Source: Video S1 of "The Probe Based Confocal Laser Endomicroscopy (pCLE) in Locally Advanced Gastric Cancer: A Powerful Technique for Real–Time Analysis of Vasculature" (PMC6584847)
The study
The authors image the stomach lining of living patients with gastric cancer during gastroscopy, using a confocal probe passed through the endoscope. They score the tumour blood vessels for four features, each present or absent: leakage, tortuous vessels, large vessels and aberrant blood flow. They compare the scores with clinical data and with vessel markers in biopsies.

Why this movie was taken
It is an example recording from one gastric cancer patient, used to illustrate the vessel assessment. Single greyscale panel with a circular field of view (Cellvizio, GastroFlex UHD probe). The signal is fluorescein, injected into a vein; images were recorded within the first 10 min after injection. Fluorescein fills the blood plasma and can pass into tissue; blood cells are not labelled. Recordings were acquired at 12 frames per second; the playback speed of this clip and the length of real time it covers are not stated. Whether it was taken before or after chemotherapy is not stated. Scale bar 20 µm.

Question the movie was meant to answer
What do the vessels in this field look like, and how does blood move through them, if movement can be seen?

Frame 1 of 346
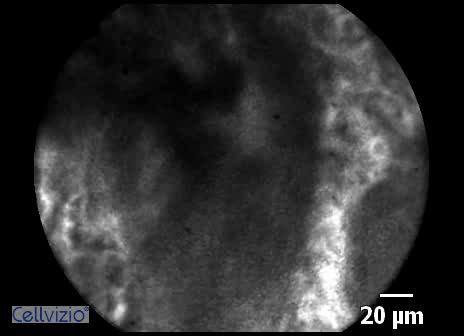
The system is the living stomach lining of a patient with gastric cancer, where blood vessels run through the connective tissue between glands or tumour cell nests. Fluorescein marks plasma and whatever plasma reaches. In healthy mucosa, small molecules like this also cross capillary walls, but vessels stay narrow and regular and red cells pass steadily, appearing as dark gaps in bright plasma. In tumours, VEGF-driven growth commonly leaves vessels wide, winding, poorly covered by pericytes and leaky, so flow can slow, stall or reverse. The recording asks which of these traits this field shows.

At this moment no vessel can be traced with confidence. Fluorescein fills an irregular strip of tissue roughly 20–40 µm wide and a patch on the opposite side, both enclosing dark, rounded, cell-sized profiles. This pattern fits dye that has spread into the stroma around unlabelled cells, which would suggest leakage, though a vessel lying within the brightest stretch is possible. The broad, dim region between them is probably epithelium, a gland or tumour nest that takes up little dye, or tissue out of the focal plane or poorly touching the probe. A single frame cannot show flow; moving dark cells within a bounded bright channel would.

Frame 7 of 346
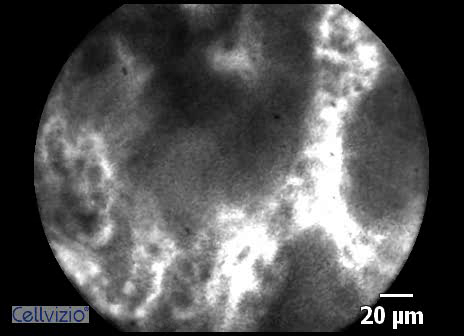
The stroma now reads as a branching partition between dark, smooth-edged compartments. As the tissue slides past the probe, the strip proves to fork around another rounded compartment and to join a second bright patch. Because the compartments stay dim beside dye-soaked stroma, they are more likely glands or tumour nests, whose packed, joined cells admit little fluorescein, than merely tissue out of focus.

The bright stroma has ragged borders and holds many dark, unlabelled cell-sized profiles, probably stromal or inflammatory cells; the tiniest dark points stay fixed to the probe while tissue slides beneath, so they are not red cells. Dye spread this widely outside any visible vessel wall supports leakage, although fluorescein also escapes from normal capillaries, and saturation could hide a vessel inside. The rapid brightening coincides with the shift and also lifts dim areas, so it more likely reflects a new plane or better probe contact than fresh leakage. The profiles largely move with the tissue, so no blood flow can be read yet.

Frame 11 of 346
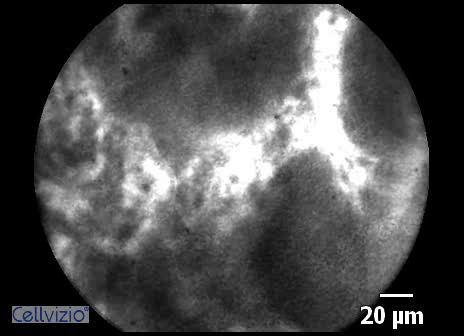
The stroma continues as a dye-filled partition between gland- or nest-like compartments, now sliding together past the probe. More of the lowest compartment comes into view as a smooth, rounded dome that excludes most dye, strengthening the gland or tumour-nest reading. Beside it, a bright stromal extension fades much too quickly for fluorescein to have cleared, so the tissue has probably tilted or shifted in depth. The two sides also slide by different amounts, showing that the soft mucosa shears.

The upright arm of the fork, about 20 µm wide, now looks evenly bright with straighter borders. It could hold a wide vessel, but saturation hides any wall, and packed, dye-soaked stroma would look similar.

Dark, cell-sized profiles in the bright patch beside the dome change shape and number, while one farther across persists within its bright surround and travels with the tissue. The former could be moving blood cells, but shear and changing depth explain them equally well, so flow remains unproven.

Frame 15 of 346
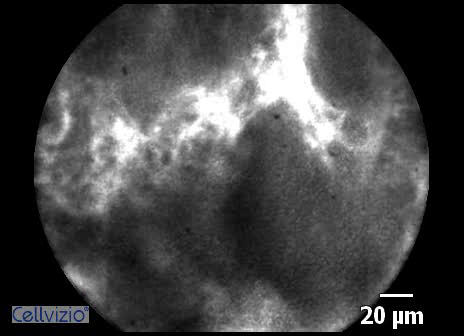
The mucosa moves as one soft sheet, carrying the stromal fork and both sides about 35 µm past the probe. This is bulk tissue motion, probably from breathing, peristalsis or the probe, not blood flow. A dark, roughly 10 µm profile beside the fork keeps its place in the stroma, as an embedded cell or cell group would.

The dome-shaped compartment still excludes most dye, and bright tissue now appears beyond its far side, about 100 µm from its apex. That fits a gland or tumour nest enclosed by stroma, though its outline is incomplete. Its narrower apex probably reflects tilt or compression.

A curved bright band about 5 µm wide, on the side away from the fork, could be a winding capillary or merely a dye-filled stromal rim. No cells visibly pass along it, so tortuosity and flow remain unproven.

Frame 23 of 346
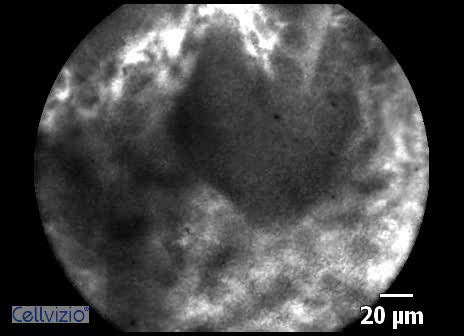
The mucosa keeps sliding as a sheet, about 60–70 µm further past the probe, and brings the far side of the dome-shaped compartment into view. Dye-filled stroma now curves around its far end and the side away from the earlier bright patches, enclosing a dim body roughly 120 µm across. This strengthens the gland or tumour-nest reading, with tightly packed cells admitting little fluorescein, although one flank still blends into dim tissue and no lumen or cell borders show. Its outline shortens and broadens as its two ends travel unequally, so the tissue probably deforms or tilts.

At the fork, one flank resolves into dye-filled strands around dark, cell-sized gaps, which favours soaked stroma over a wide vessel there; the upright arm leaves view untested, as does the curved band. The newly exposed stroma is mottled, consistent with leaked dye, but shows no traceable vessel or independent cell flow.

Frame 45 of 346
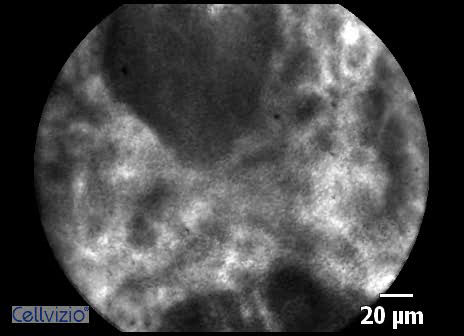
The mucosa now nearly settles after one more quick slide of about 65 µm, showing stroma roughly 60–80 µm wide between the dome-shaped compartment and two newly exposed ones. These are also dark, smooth-edged and rounded against dye-filled tissue, so the gland or tumour-nest reading now rests on a repeated pattern, though it cannot tell the two apart.

A narrow septum, about 15 µm across, separates the new pair and carries two roughly parallel bright lines. They could be dye-filled rims along each compartment or thin capillaries; no cells visibly pass along them.

During the near-pause, dark profiles in the stroma largely hold their arrangement, as embedded cells or cell groups would, then shift back with the tissue by about 10 µm. That argues against these being flowing blood cells, but blood moving in a plane just out of focus could escape. Widespread dye remains compatible with leakage. Stroma beside the dome was dim earlier and is now bright, so dimness alone did not identify epithelium; contact or focus also contributed.

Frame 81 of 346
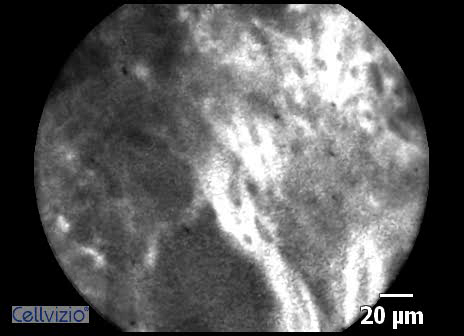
The mucosa reverses its slide, carrying the dome-shaped compartment back about 100 µm by frame 69, then shifts quickly enough that tissue from the end of the interval cannot be matched securely to the start. The returning dome proves to be lobed: bright tissue reaches into it as a strand bundle, probably one limb of the earlier stromal fork, and a smooth, curved band. This fits stroma or vessels entering between gland or tumour-nest lobes.

The band, roughly 12–15 µm wide, keeps its shape and even brightness as it travels, with no dark cells inside it. It could be a plasma-filled vessel, but a dye-filled septum or cleft fits at least as well, since blood cells would normally break up its brightness.

Beside another dark compartment, bright strands now converge into a band about 20 µm wide with two bright edges and a dimmer core. It could be one wide vessel with plasma along its walls, paired capillaries, or a septum with dye-filled rims. Its dark, cell-sized gaps cannot be followed between frames, so flow remains unread, while diffuse dye nearby still permits leakage.

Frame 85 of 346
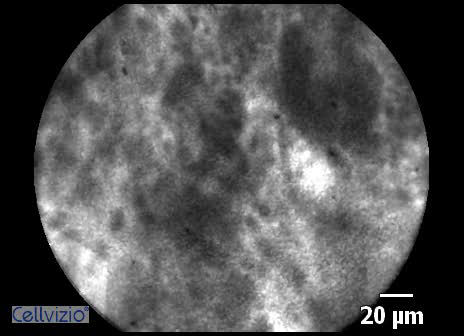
The mucosa makes another rapid slide, about 80 µm in two steps with repeated pictures between them, carrying the two-edged band almost out of view. The band's strands splay around elongated dark gaps and keep much of this pattern as they travel, as fixed tissue or vessel walls would. Their shared motion is tissue displacement and gives no evidence of blood flow.

An intensely bright oval, roughly 20 by 40 µm, now lies beside a newly exposed dark compartment with a smooth flank. The oval travels with the tissue and dims slightly, so it could be a wide vessel cut obliquely or a pocket of dye-soaked stroma; no wall or passing blood cells distinguish these. A dark speck on it stays fixed to the probe, so it is not a blood cell.

Elsewhere, mottled stroma with unlabelled cell-sized profiles remains compatible with leakage. The previously saturated stroma is much dimmer as it shifts, probably through a change of depth or probe contact, since dye would not clear this fast.

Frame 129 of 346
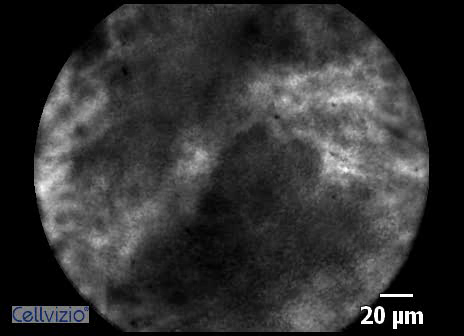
The mucosa slides rapidly through several fields, then nearly settles beside another gland- or tumour-nest-like compartment. On the way, the stroma shows rounded, unlabelled profiles mostly about 5–10 µm wide in bright surrounds, probably inflammatory or other stromal cells bathed in leaked fluorescein. Nearly straight bright bands then run parallel across the field with dark cells between them. They may be capillaries, the edges of one wide vessel or fibrous stroma, but they leave before flow can be tested, as does the bright oval.

The new compartment, over 75 µm wide with a notched top, excludes dye while mottled stroma borders it. Over the settled stretch its outline and bright streaks persist, drifting by up to about 10 µm and partly back, with the stroma moving more than the compartment's flank. Small changes in the mottling fit this shear or a change of depth, so no blood flow can be read. Leakage stays plausible; vessel width and tortuosity remain undecided.

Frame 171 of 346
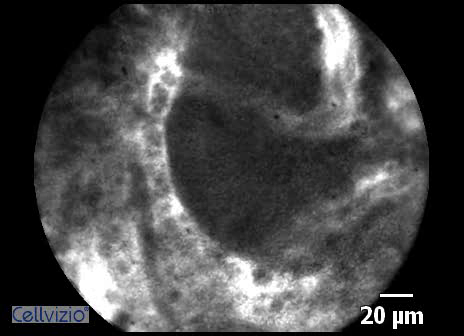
The mucosa holds its drift only briefly, then reverses and slides back about 500 µm over tissue already crossed. The notched compartment, the streaked stroma and the bright oval beside its dark compartment pass again in reverse order, so these are fixed structures. The oval is still bright, smaller and partly dark inside, probably because it is now cut at another depth.

The slide ends on a sharper view of two smooth, dark compartments, each roughly 100–120 µm across, beside the earlier two-edged band. That band now appears as a curved, dye-filled septum that wraps the end of one compartment and partly separates it from the next, giving the clearest sign yet of glands or tumour nests lined by tight stroma. The septum dims midway, so the two may be joined lobes.

Along their shared flank runs a bright, ladder-like band, up to about 20 µm wide, holding dark, rounded profiles roughly 5–12 µm across in near single file. It is the best capillary candidate so far: the compartment's edge stays sharp while the profiles rearrange from picture to picture, as blood cells passing in plasma would. The tissue is moving fast, however, and a change of depth or stromal cells in leaked fluorescein could also explain this. Flow is therefore suggested but not shown, while mottled, dye-soaked stroma beyond still favours leakage.

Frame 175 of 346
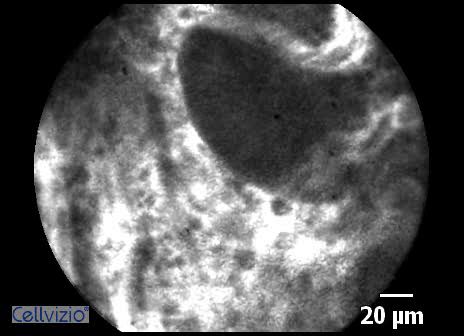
The mucosa slides about 40 µm further in two quick steps, with repeated pictures between them, and the shift reveals that the septum runs continuously along the top of the dark compartment. That corrects the earlier suggestion of joined lobes: at least at this depth, these are two separate glands or tumour nests. The septum splits into parallel bright strands with thin dark lines between them, fitting dye-filled connective tissue or narrow capillaries pressed between the compartments.

The ladder-like band stays an unproven capillary candidate: its file of profiles rearranges again, as passing blood cells would, but its edges merge into mottled stroma while the tissue is moving. A roughly 12 µm dark profile keeps its place in a notch at the compartment's lower edge, as an embedded stromal or inflammatory cell or small cell group would.

The stroma brightens broadly as it shifts, probably through depth or contact, and unlabelled profiles stud it without a bounding wall. Leakage therefore remains plausible, but still no flow can be shown.

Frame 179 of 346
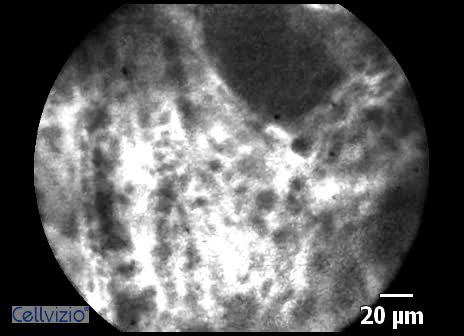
The mucosa slides another 40 µm or so in two quick steps, and the cells studding the stroma travel with it. The notch profile, a second one about 12 µm across and smaller neighbours broadly keep their spacing. Such matched motion fits cells embedded in dye-soaked stroma, probably inflammatory or other stromal cells, rather than blood cells carried in plasma; this strengthens the leakage reading without showing where dye escaped.

The profiles also stand out better, and one faint patch darkens into an elongated shape, then resolves into two. A slight change in depth explains this more readily than cells moving or dividing. The compartment's lower end narrows between its smooth flank and adjoining strands, consistent with tilt or depth.

Away from the compartment, long dark strips about 10–15 µm wide alternate with bright bands and partly break into files of profiles. They could be rows of stromal cells, fibrous or muscle bundles, or vessels packed with red cells. No profile advances along them, so flow remains unread.

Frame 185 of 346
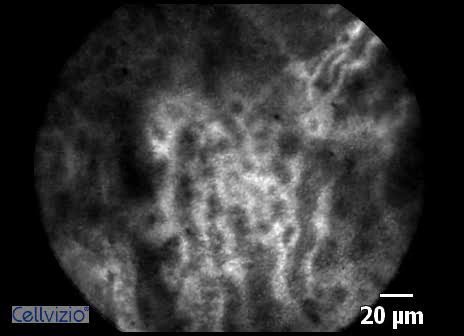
The mucosa slides on in three shortening steps, about 35–40 µm in all, and dims so quickly that depth or probe contact, rather than dye clearance, must have changed. The loss of saturation tests whether glare was hiding a vessel: much of the stroma beneath still shows packed, unlabelled cell-sized profiles without walls, which favours dye-soaked stroma at this depth. One profile about 12 µm across travels with its surroundings throughout, as an embedded cell or small cluster would. The notch profile is less secure than noted earlier, because it probably becomes an elongated gap between strands.

Those strands, beside the departing compartment, sharpen into wavy, roughly parallel lines that loop around dark gaps. Another sinuous pair, up to about 20 µm apart, appears farther into the stroma. These could be tortuous capillaries, the plasma-lined edges of wider vessels, or dye-coated connective-tissue fibres. Between the sinuous pair, the dark contents change from picture to picture while a cell just outside keeps its shape, which would fit blood cells passing along a winding vessel. Depth is changing too, so tortuosity is plausible and flow is only suggested.

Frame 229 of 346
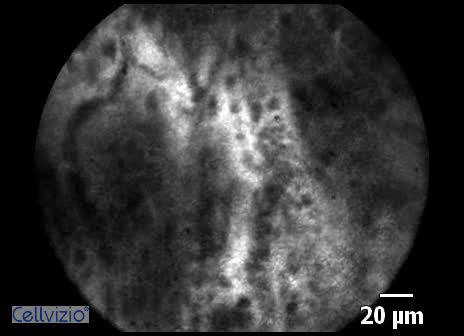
Blood is flowing through vessels in this stroma. The mucosa slides on about 40 µm, almost stops near frame 201, then turns back by roughly 85 µm. Through this slow turn, several channels keep their borders while their dark, unlabelled contents are replaced from one distinct picture to the next. Cells just outside keep their shape and place, so tissue sliding or a change of depth cannot explain it; blood cells carried in fluorescent plasma do.

The clearest channel is straight, about 12 µm wide, with two bright edges. Its dark cells pass mostly in single file, and at frames 193 and 197 a bright plug of plasma fills a gap in the file. The rows between the parallel bright lines change in the same way, so they include neighbouring vessels, each about 12 µm wide. The sinuous pair encloses another, about 14 µm wide, which makes tortuosity better founded.

Later a broader channel, about 18 µm wide, carries several cells abreast beside a bright strip whose own cells stay fixed. Part of a dark line about 7 µm wide, arching over another compartment, also changes its contents, fitting a capillary packed with cells. No single cell can be matched between pictures, so speed and direction stay unread, and gaps in a file also occur in normal capillaries. Rounded cells outside the channels remain embedded in dye, keeping leakage plausible.

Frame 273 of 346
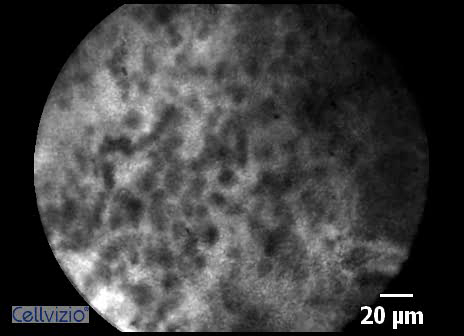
Blood keeps flowing as the mucosa slides roughly 220 µm past the probe, nearly stopping around frames 241–245. In that pause the broad channel, about 18 µm wide, shows a new arrangement of dark cells in each distinct picture, although its borders and the cells beside it stay still. A second channel, about 12 µm wide, runs along the flank of a sharply bounded, dye-excluding gland or tumour nest. Its file of dark cells changes in the same way, so these are blood cells in a vessel hugging the compartment. A thinner track curves beside another compartment. Cells are replaced too completely between pictures to show which way they travel, and no channel visibly stalls.

The stroma then opens into a broad, cell-rich bed. A pair of rounded, unlabelled cells about 10 µm across and a nearby cluster keep their arrangement as they travel, so they are embedded, probably lymphocytes, plasma cells or other stromal cells bathed in fluorescein. No wall encloses this bed, which favours dye in tissue and supports leakage, although normal capillaries also pass fluorescein.

Paired bright strands curve over the top of the nest and could be a capillary or a connective-tissue septum. A dark, bent and possibly branching strand about 7 µm wide now appears among the cells. It could be a capillary packed with red cells, or elongated stromal cells; its late arrival leaves flow untested.

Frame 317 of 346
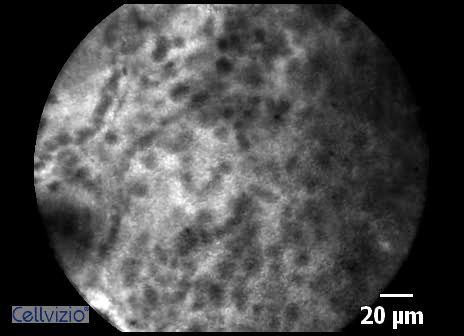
The stroma now shows narrow, winding capillaries with blood moving through them, as the mucosa slides about 75 µm quickly, then drifts slowly and partly turns back. The bent dark strand, about 6–7 µm wide, sharpens into a continuous line with a side arm, then becomes beaded. A second strand, about 9 µm wide, enters along a bright patch and bends at least twice between bright edges. A third, also about 9 µm wide, curves for about 100 µm through the cell bed.

During the slow drift all three keep their course while the beading inside them changes from picture to picture, and the rounded cells around them hold their shape and arrangement. Blood cells packed in narrow plasma channels would do this; fixed rows of stromal cells would not. The change is strongest in the third strand and weaker in the other two, where a slight shift of depth may contribute.

The bends support tortuosity, while these vessels are narrow rather than large. No bead can be followed securely, so direction and speed remain unread and the flow cannot be called normal or aberrant. A newly exposed dark body beside the second strand may be another gland or nest. The many rounded cells between the capillaries are probably inflammatory or other stromal cells in leaked fluorescein.

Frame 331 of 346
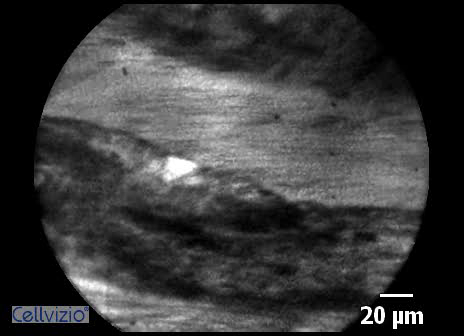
Blood flow probably persists in the narrow capillaries while the mucosa drifts about 27 µm and returns: parts of the curved and bent strands still change their contents as the embedded cells around them hold their arrangement in dye-filled stroma. The second strand fades into its cell-filled surroundings, then reappears as the tissue comes back. This supports a fixed vessel moving in and out of the focal plane, so its own fading says nothing about flow.

The tissue then jumps to a field unlike any before. A dye-filled channel or sheet, about 40–70 µm wide, runs between dark borders, with fine streaks along its length and no cell-sized profiles. It could be a vessel far wider than those seen so far, its streaks left by blood cells passing too fast to resolve. However, similar streaks mark other tissue here, and rapid sliding would smear the image the same way, although the sharp bright patch at its edge shows little smearing. Fluid in a mucosal cleft or fibrous stroma also fits. Streaks that continue while the borders hold still would favour flow.

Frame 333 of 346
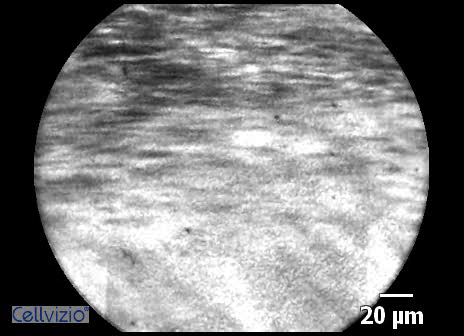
The mucosa jumps again, probably faster than the probe can scan it cleanly, and the candidate wide vessel is lost before its flow could be tested. The picture first repeats unchanged, so its steady borders say nothing about flow. The next field is bright almost throughout, with streaks about 10–30 µm long running the same way as those inside the channel, but with no walls to confine them.

Streaks across a whole field fit tissue smeared by rapid sliding better than blood cells in a vessel, especially as the specks fixed to the probe stay sharp. This weakens the earlier suggestion that fast blood cells made the channel's streaks, though a wide vessel there is not excluded.

The bright area is probably dye-soaked stroma, or possibly fluorescein-containing fluid at the surface. It brightened between two successive distinct pictures, so a new place, depth or probe contact explains it better than fresh leakage. Vessel shape and flow cannot be read here.

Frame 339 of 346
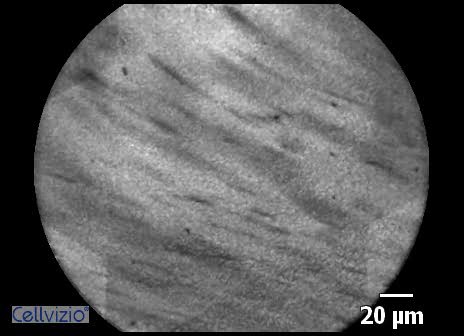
The mucosa is still sliding fast, and the streaks change direction from one distinct picture to the next: level at first, then oblique, then steep with broad bands about 20 µm wide, and finally oblique again at a shallower slope. A vessel or fibre bundle would keep its axis unless a new one arrived each time. The turning therefore fits tissue drawn out by motion in changing directions, while specks fixed to the probe stay sharp. This further weakens the reading of the earlier channel's streaks as fast blood cells.

At the end, the dye-soaked tissue holds tapered, unlabelled profiles about 15–30 µm long and 3–5 µm wide. They are probably stromal or inflammatory cells stretched by the motion, though fibroblasts, smooth muscle or slender capillaries could look similar. No walls enclose them. The field dims too fast for fluorescein to have cleared, so depth or contact probably changed. With the tissue smeared, the flow seen in the earlier capillaries cannot be followed here, while leakage stays plausible.

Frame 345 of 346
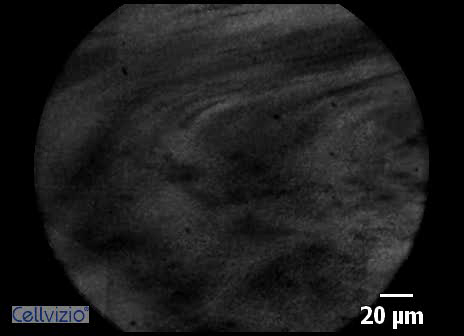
The mucosa keeps sliding and turning under the probe, and the fluorescein signal then drops sharply, most likely because the probe loses contact or shifts depth; dye would not clear this fast. Streak direction now changes within single pictures: oblique or steep above, level below. Because this type of probe scans line by line, tissue changing direction mid-scan would do this, which further supports smearing over blood flow.

Where smearing briefly eases, dye-soaked stroma again shows unlabelled profiles about 10–15 µm across, probably inflammatory or other stromal cells, with no vessel wall around them. In the final dim field, a bright strand about 5 µm wide curves for some 35 µm. It could be a winding capillary, a septum or tissue bent by the turning motion.

The recording therefore ends with leakage plausible and winding, perfused capillaries seen earlier. The widest channel with proven flow was about 18 µm across, and no larger vessel was established. Blood cells plainly moved, but too fast to follow between pictures, so their direction and speed are unread and the flow cannot be called normal or aberrant.

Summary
In this living stomach lining, blood vessels supply connective tissue packed between glands or tumour nests. Injected fluorescein fills plasma and crosses into tissue; joined epithelial cells probably admit little, leaving compartments dark beside bright stroma. Each picture is shown twice, so the 173 distinct pictures would span about 14 s at 12 per second, if none were dropped.

From frames 1 to 45, the mucosa slid as a soft, shearing sheet, exposing a dome-shaped compartment about 120 µm across, then two others. It slid back, jumped, settled near a notched compartment (frames 113–129), then reversed about 500 µm over the same tissue by frame 171. By frame 175, a continuous dye-filled septum separated two compartments. As motion slowed (frames 187–257), blood cells could be seen moving through several channels about 7–18 µm wide. By frame 273, the stroma formed a broad bed of unlabelled, embedded cells, crossed by narrow, winding capillaries whose contents also changed (frames 281–329). From about frame 331, fast motion smeared the tissue, and the signal fell by frame 345. Brightness changes were too fast for dye clearance and probably reflected depth or probe contact.

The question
The movie shows perfused vessels and partly answers what the flow is like. In frames 187–257, and more weakly in 281–329, dark cells inside fixed channels are replaced from one picture to the next while cells just outside stay put. Blood therefore moves, in single file in the narrower channels and several cells abreast in the widest. No cell can be followed between pictures, so direction and speed are unread. No channel visibly stalls, but reversal cannot be excluded, so flow cannot be called normal or aberrant. In an earlier series by pCLE, aberrant flow was rarely detected in gastric cancer (PMC5575283).

A sinuous channel (frames 185–207) and bent capillaries (281–319) support tortuosity. The widest channel with proven flow is about 18 µm, broad for a capillary; whether it counts as large depends on the cut-off. The 40–70 µm channel at frame 331 was lost before it could be tested. Dye lies widely in stroma without enclosing walls (frames 45, 175 and 273), which supports leakage; however, normal capillaries also pass fluorescein, and no escape point was seen.

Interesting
First, the stroma between vessels holds many rounded, unlabelled cells, mostly 5–12 µm across (frames 175–179 and 273). They could be an inflammatory infiltrate, or scattered tumour cells. I am fairly sure they are embedded cells, but unsure of their type. Matched biopsies stained for CD45, CD3, CD138 and cytokeratin would tell.

Second, the compartments stay dark with smooth edges beside dye-soaked stroma (frames 45 and 175), suggesting that their epithelium still restricts dye. I am moderately sure, since depth and contact also alter brightness, and glands cannot be told from tumour nests. Longer imaging at fixed depth, with histology and claudin staining of the same site, would test this.

Third, bright plasma gaps interrupt the file of blood cells in one channel (frames 193 and 197), while nearby dark capillaries look densely packed. Red cells may be unevenly shared between neighbouring vessels, but such gaps also occur in normal capillaries, so my confidence is low. A stabilised probe with fast line scans along several vessels would give cell spacing, speed and direction, and CD31 staining would confirm their walls.

